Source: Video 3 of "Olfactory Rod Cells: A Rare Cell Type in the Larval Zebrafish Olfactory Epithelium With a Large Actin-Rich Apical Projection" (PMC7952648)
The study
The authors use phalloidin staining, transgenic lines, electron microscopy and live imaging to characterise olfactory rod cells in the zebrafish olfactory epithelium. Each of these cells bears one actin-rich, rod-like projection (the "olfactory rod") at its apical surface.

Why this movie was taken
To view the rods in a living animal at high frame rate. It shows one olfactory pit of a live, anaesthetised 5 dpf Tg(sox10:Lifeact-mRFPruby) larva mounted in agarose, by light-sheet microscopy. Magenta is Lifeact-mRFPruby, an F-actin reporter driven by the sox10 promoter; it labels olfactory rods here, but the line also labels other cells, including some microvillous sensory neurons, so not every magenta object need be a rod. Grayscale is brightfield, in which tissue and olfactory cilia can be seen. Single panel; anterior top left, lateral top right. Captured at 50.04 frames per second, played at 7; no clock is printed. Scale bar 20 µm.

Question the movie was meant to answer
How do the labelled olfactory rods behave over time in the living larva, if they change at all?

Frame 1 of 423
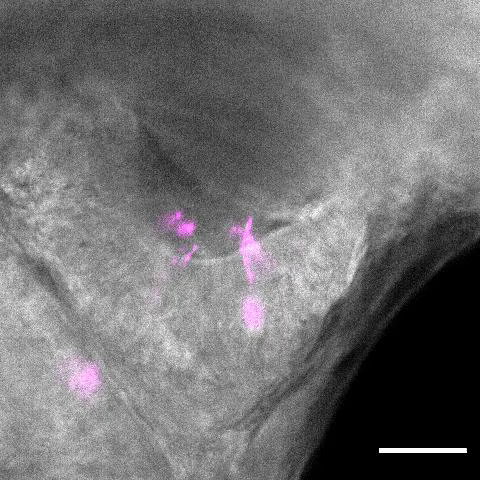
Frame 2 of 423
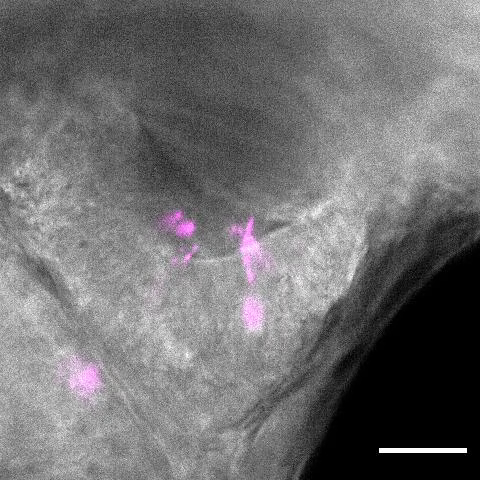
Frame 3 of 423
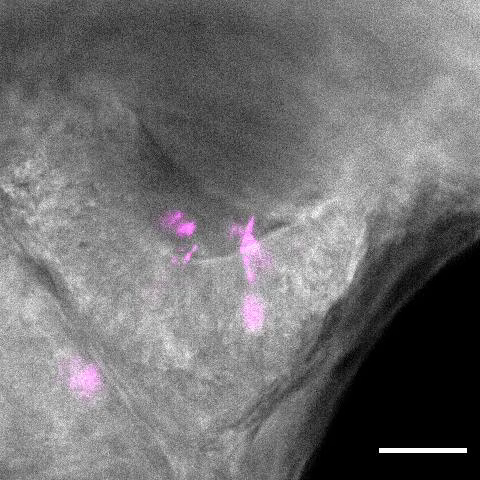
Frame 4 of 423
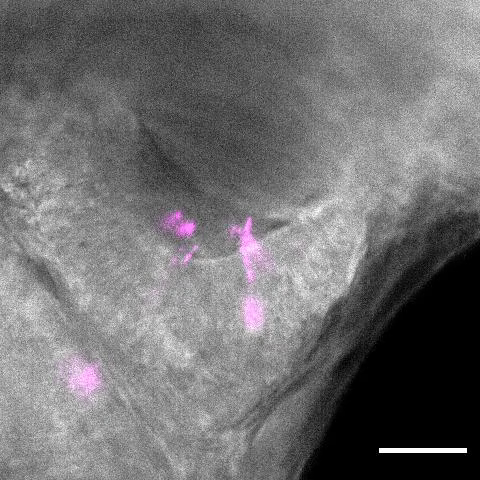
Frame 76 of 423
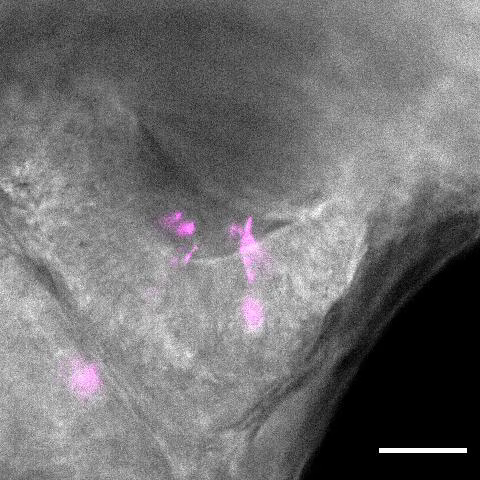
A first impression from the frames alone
The rod's rate matches the nearest probable cilia, pointing to passive drive by flow or contact. Frames: brightfield flicker beside the rod peaks at about 17 Hz, like the rod, and is absent at the opposite wall; part of the rod's motion is in step with it, but the phase varies. Knowledge: multiciliated cells of the larval pit beat at tens of hertz. Inference: neighbouring cilia probably push the rod. Brightfield bleed into the rod's outline or active force in the rod cell remain alternatives.

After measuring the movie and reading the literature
Beating cilia probably shake one olfactory rod
In one live fish larva, the actin rod of one nose cell wobbled at the same rate as, and partly in step with, what look like beating cilia beside it, as expected if the cilia push it, though nobody stopped the cilia to test this.

The deciding test, watching rods while the cilia are stopped, cannot be run on these movies. What follows concerns one rod in one larva.

The question is whether the actin rod of an olfactory rod cell moves by itself or is moved by cilia around it. The first reader's observation holds. Tracked on magenta alone, the rod tip oscillates at 17.03 Hz with a second line at 17.39 Hz; the shaft below the surface and the cell body do not. The motion is tiny, about 0.05 µm rms, and disappears in noise at the base. Brightfield flicker just lateral to the rod has the same lines, and the opposite wall, mid lumen and tissue have none. Coherence with the rod is confined to a patch around and lateral to it, with phase changing across the patch. Brightfield bleed into magenta is a poor explanation, because mean magenta is zero over the strongest flicker, although a small 17 Hz residual remains there.

A delay was found after the fact. Flicker 6-9 µm lateral matches the rod best when the rod is read about 11 frames later. The lag is positive in 4 of 4 quarters, its bootstrap interval stays above zero with long blocks, and 8 frames remain with the two main lines removed. Against it: there is no delay in 17.6-20 Hz, its size changes with band, and the map is a step between two patches, not a smooth wave. The frequency trace of the far patch does not follow the rod, while that of near cilia does. I therefore treat the delay as suggestive, and withdraw the claim that irregularities travel along the carpet.

Passive drive by cilia remains the best explanation, at about 80%. It fits SEM images in which rods lie among cilia. Still rods in larvae fully mounted in agarose are compatible but do not discriminate. An active rod locked to cilia is not excluded, flow and contact cannot be separated, and 17 Hz may be an alias of 33 Hz in both signals.

The source paper already offers ciliary beating as a possible cause; no frequency, coherence or delay appears in the parts read. Nose cilia are known to beat in local frequency patches with metachronal waves (PMC9940908). What is left as new is a measured match, in rate and partly in phase, between one rod and its nearest cilia. It should be repeated in more rods, above 100 frames per second, with and without beating cilia.

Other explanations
1) Active rod oscillator locked to the cilia: about 10%. For: it could give the same coherence and lag. Against: no 17 Hz movement of shaft or soma; the rod is actin-rich and lacks acetylated tubulin. Not excluded. 
2) Brightfield bleed into the magenta outline: about 4%. Against: brightfield cancels in the colour difference; mean magenta is zero over the strongest flicker. For: 11-12% of red pixels at the tip clip, and a small residual at 17 Hz is seen there (1.36x against 5.65x on the rod). 
3) The rod or its blur makes the flicker: about 4%. It may add to the patch within about 2 µm of the rod, where lag is near zero. Against: flicker is strongest a few micrometres lateral. 
4) Stage or whole-animal vibration, or camera banding: <2%. Soma, opposite wall and background are flat. 
5) An unseen out-of-plane group of cilia driving both flicker and rod: a version of passive drive, not excluded; it would make the measured delay incidental.

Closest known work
Nearest: PMC7952648, the source paper (opened): same movie, rods oscillate, ciliary beating offered as possible cause. New here: a measured shared frequency and local coherence, for one rod. 
PMC9940908, eLife 2023 (passages opened): larval zebrafish nose cilia beat in local frequency patches, near 25 Hz in its example pixels, with local synchrony and metachronal waves; viscous medium lowers beat rate. Same organ and a similar coherence method; rods did not come up in the passages read. Patches of this kind could account for the two-patch step in lag. 
PMC12416361, 2025 (passages opened): rods seen near multiciliated cells; no motion in the passages read. 
Reiten 2017: known only through citation; not found by search. Searches for non-motile projections moved by cilia found nothing close; a short search is not proof of absence.

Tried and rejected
Propagation of irregularities along the carpet: claimed in the first version, now withdrawn; the lag map is a step between two patches. 
Second rod at its own rate: the side blob has weak lines near 22-24 Hz and a local 22-25 Hz brightfield patch but no coherence with it. 
True frequency from the Video 2 raster scan: best fits scatter from 16 to 38 Hz for two rods; aliasing stays open. 
One principal component of the lateral flicker gave only borderline locking at zero lag (0.37; null max 0.34) and a drifting phase difference, with instantaneous frequencies not matching (r -0.27). 
Frequency-trace match with far cilia failed. Delay in 17.6-20 Hz not found.

